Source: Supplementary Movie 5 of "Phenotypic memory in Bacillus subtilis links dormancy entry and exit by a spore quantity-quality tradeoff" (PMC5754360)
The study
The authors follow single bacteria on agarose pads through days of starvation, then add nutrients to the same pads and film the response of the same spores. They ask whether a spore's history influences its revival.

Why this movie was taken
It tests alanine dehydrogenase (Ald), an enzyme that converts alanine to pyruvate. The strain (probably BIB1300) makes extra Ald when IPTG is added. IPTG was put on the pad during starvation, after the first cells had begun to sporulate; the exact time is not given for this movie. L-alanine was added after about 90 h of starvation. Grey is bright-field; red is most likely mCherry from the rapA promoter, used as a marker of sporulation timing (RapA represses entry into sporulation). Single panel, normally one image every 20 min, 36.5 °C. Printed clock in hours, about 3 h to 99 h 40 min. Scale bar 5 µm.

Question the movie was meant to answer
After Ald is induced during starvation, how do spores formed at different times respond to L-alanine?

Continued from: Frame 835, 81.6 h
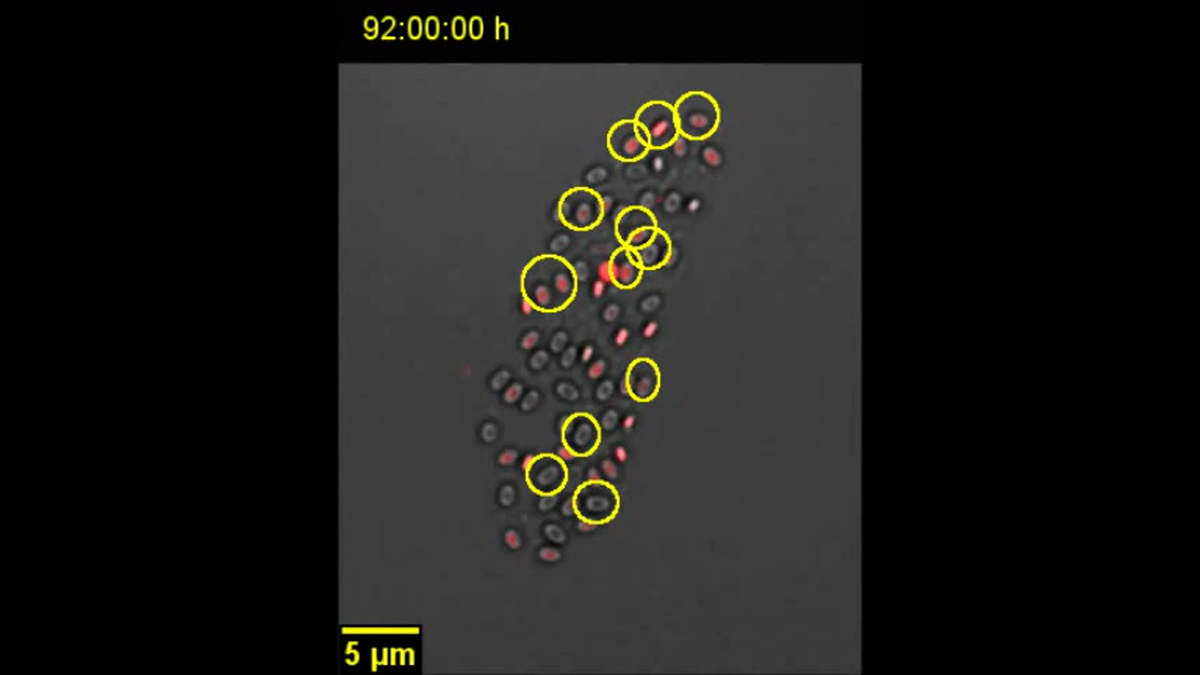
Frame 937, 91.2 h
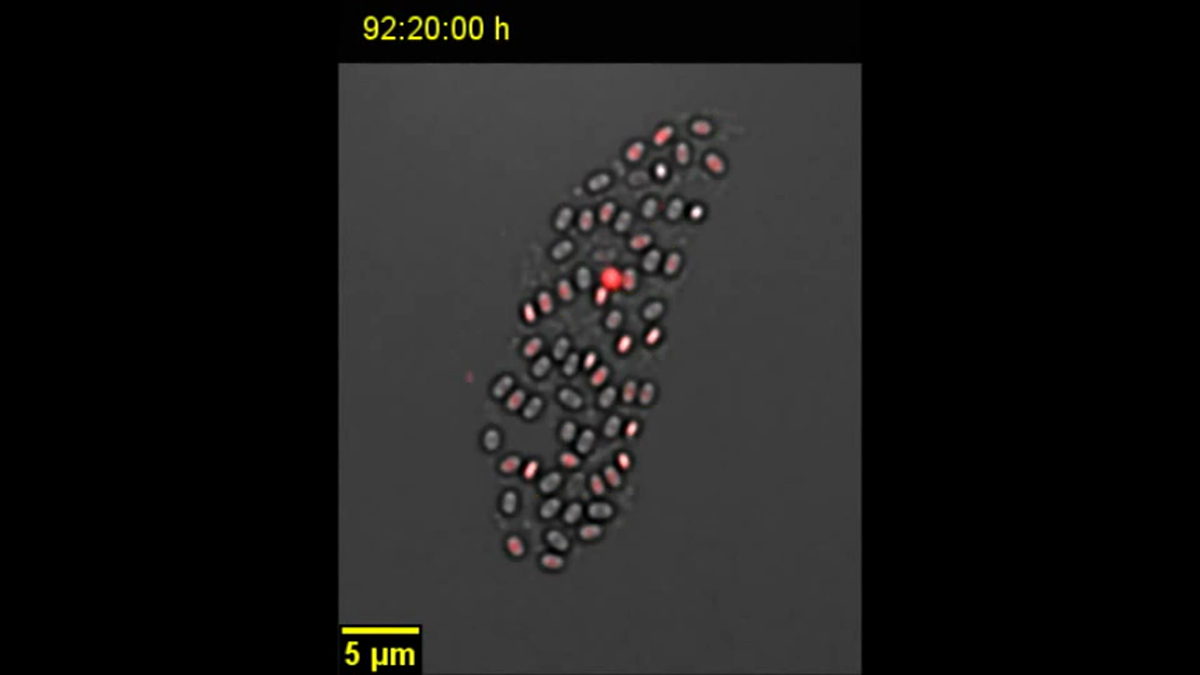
Germination has almost paused: in 20 min only one more spore clearly revives, and the germinated majority has not yet begun outgrowth. The labelled spore on the upper edge of the tip, ringed earlier and still slender at 92:00, becomes a broader oval with duller contrast by 92:20, as expected when the cortex opens and the core takes up water. It keeps strong mCherry, so germination does not empty the core of protein.

About ten other spores stay slender and refractile. Roughly eight are clearly labelled, while two near the upper end carry little mCherry, so late formation is common among the slow spores but not required.

The germinated cells remain about as long as before. Their grey interiors and the surrounding debris change appearance together, which is focus. They are probably restarting metabolism and protein synthesis, where alanine-derived pyruvate could help.

All ringed spores now appear to have germinated, so the tip spore no longer counts against the rings marking revival; outgrowth remains a guess.

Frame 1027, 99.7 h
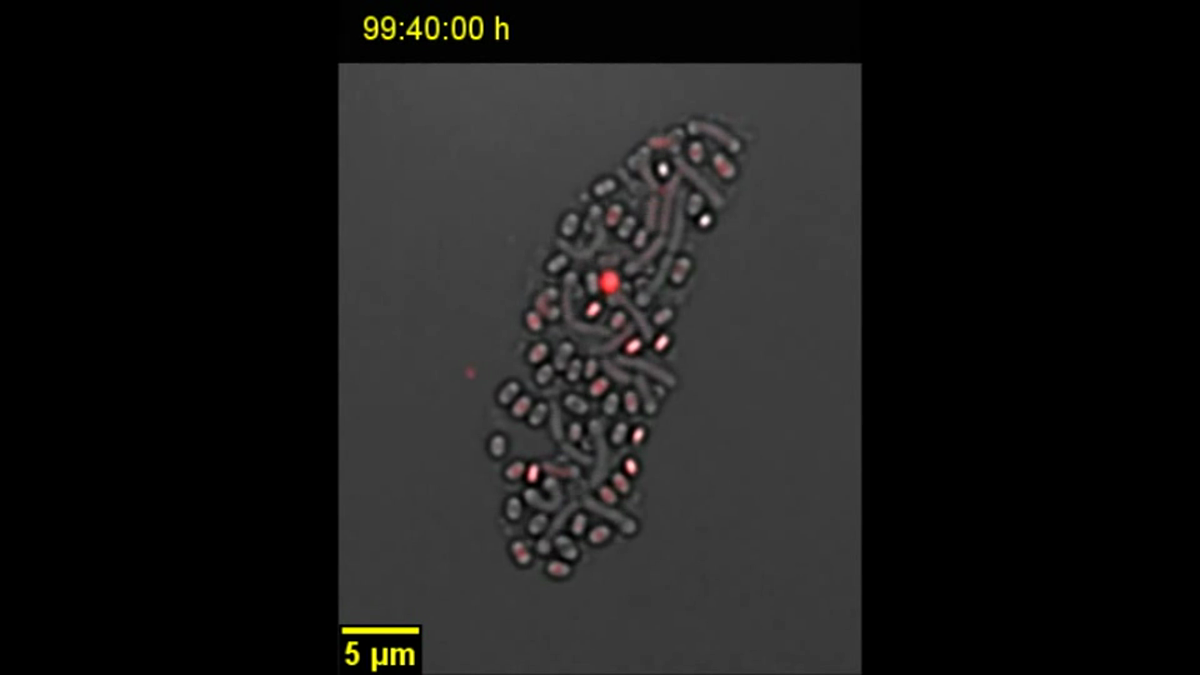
About a quarter of the germinated spores now complete revival. After a quiet ripening period, when metabolism and protein synthesis probably restart, the first cells stretch between their coat halves from about 94 h, early unlabelled spores among them. Coats open from about 95–96 h, and by 99:00 many cells are slender, often curved rods, several 4–6 µm long; some kink and separate, probably first divisions. mCherry thins along elongating cells, as expected from dilution.

Fourteen spores grow out: all thirteen ringed ones and one more. Ten were among the 33 clearly labelled, four among about 20 unlabelled, and none among about eight faintly labelled spores formed before IPTG. All ten labelled ones became refractile after IPTG, so they could carry induced Ald. In the authors' companion movie without induction, only early, unlabelled spores grow out. The contrast fits inherited Ald restoring outgrowth, since Ald is needed to grow out on alanine alone (PMC11077977), but germinated cells might also make Ald now.

Two more labelled spores germinate by about 94 h; eight stay refractile, six of them labelled, including both from the flank rod that divided after IPTG. Late formation still slows germination. The remaining spherical body keeps its label without growing.

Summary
Starving *B. subtilis* sporulates through Spo0A, and RapA delays this step. From two rods at 3 h, the lineage exceeded 60 cells by 10 h. Cells with little rapA reporter formed refractile forespores from 9 h. High-rapA cells kept growing slowly while some neighbours died, and many sporulated later. IPTG was given between 19:40 and 21:00. Late forespores matured mainly from 26 to 38 h, and mother-cell lysis freed the last by about 45 h. Their mCherry persisted to 89:20, so spore protein can outlast its mother cell by days; Ald could persist likewise.

No spore visibly germinated before alanine, added near 89:40. About 50 of 61 germinated by 92:00, losing refractility and swelling, as expected when GerA triggers dipicolinate release and cortex breakdown. Outgrowth, which needs restarted metabolism, began around 94 h. By 99:40 fourteen spores had grown out or were emerging, most germinated ones had stalled as grey ovals, and eight stayed refractile.

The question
Late spores, normally poor at outgrowth, now grow out. Ten of 33 clearly labelled spores did so, against four of 28 with little or no label, and all ten had turned refractile after IPTG. In the authors' companion movie of the rapA reporter strain without extra Ald, only early, unlabelled spores grow out. In other work, early spores normally carry more Ald and revive better on alanine (PMC7784978). So the movie fits inherited Ald restoring outgrowth to late spores, by making pyruvate and NADH. Germination does not follow the same rule: late spores were slower in both movies. One colony with small counts is not proof; Ald is invisible and the companion is a different strain. Compare 19:40, 30:00, 89:20, 92:00 and 99:40.

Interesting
Late spores germinate slowly. Nine of eleven still refractile at 92:00 carried clear mCherry. The same lag without induced Ald, and the supplement's report that Ald does not affect germination, argue against Ald consuming the germinant. Fewer GerA receptors is one guess. Test with tagged GerA in early and late spores, and with AGFK (asparagine, glucose, fructose and K⁺), which bypasses GerA.

Spores formed in between may do worst. About four of 20 unlabelled spores grew out, but none of eight faintly labelled ones, which formed just before IPTG. They may have received diluted native Ald and no induced Ald. Numbers are small. Test by following an Ald fusion from mother cell to outgrowth, and by shifting the time of IPTG.

Rods can become long-lived spheres. A swollen cell survived after its neighbour vanished near 43:40, became two joined spheres by 51 h and roughly doubled its outline. Both held mCherry for over 35 h; one was lost near alanine addition, and the other did not visibly grow afterwards. They may be wall-weakened cells with intact membranes. Their shape and retention are clear; viability is unknown. Test with wall, membrane-potential and DNA stains, and transfer to osmoprotective rich medium.

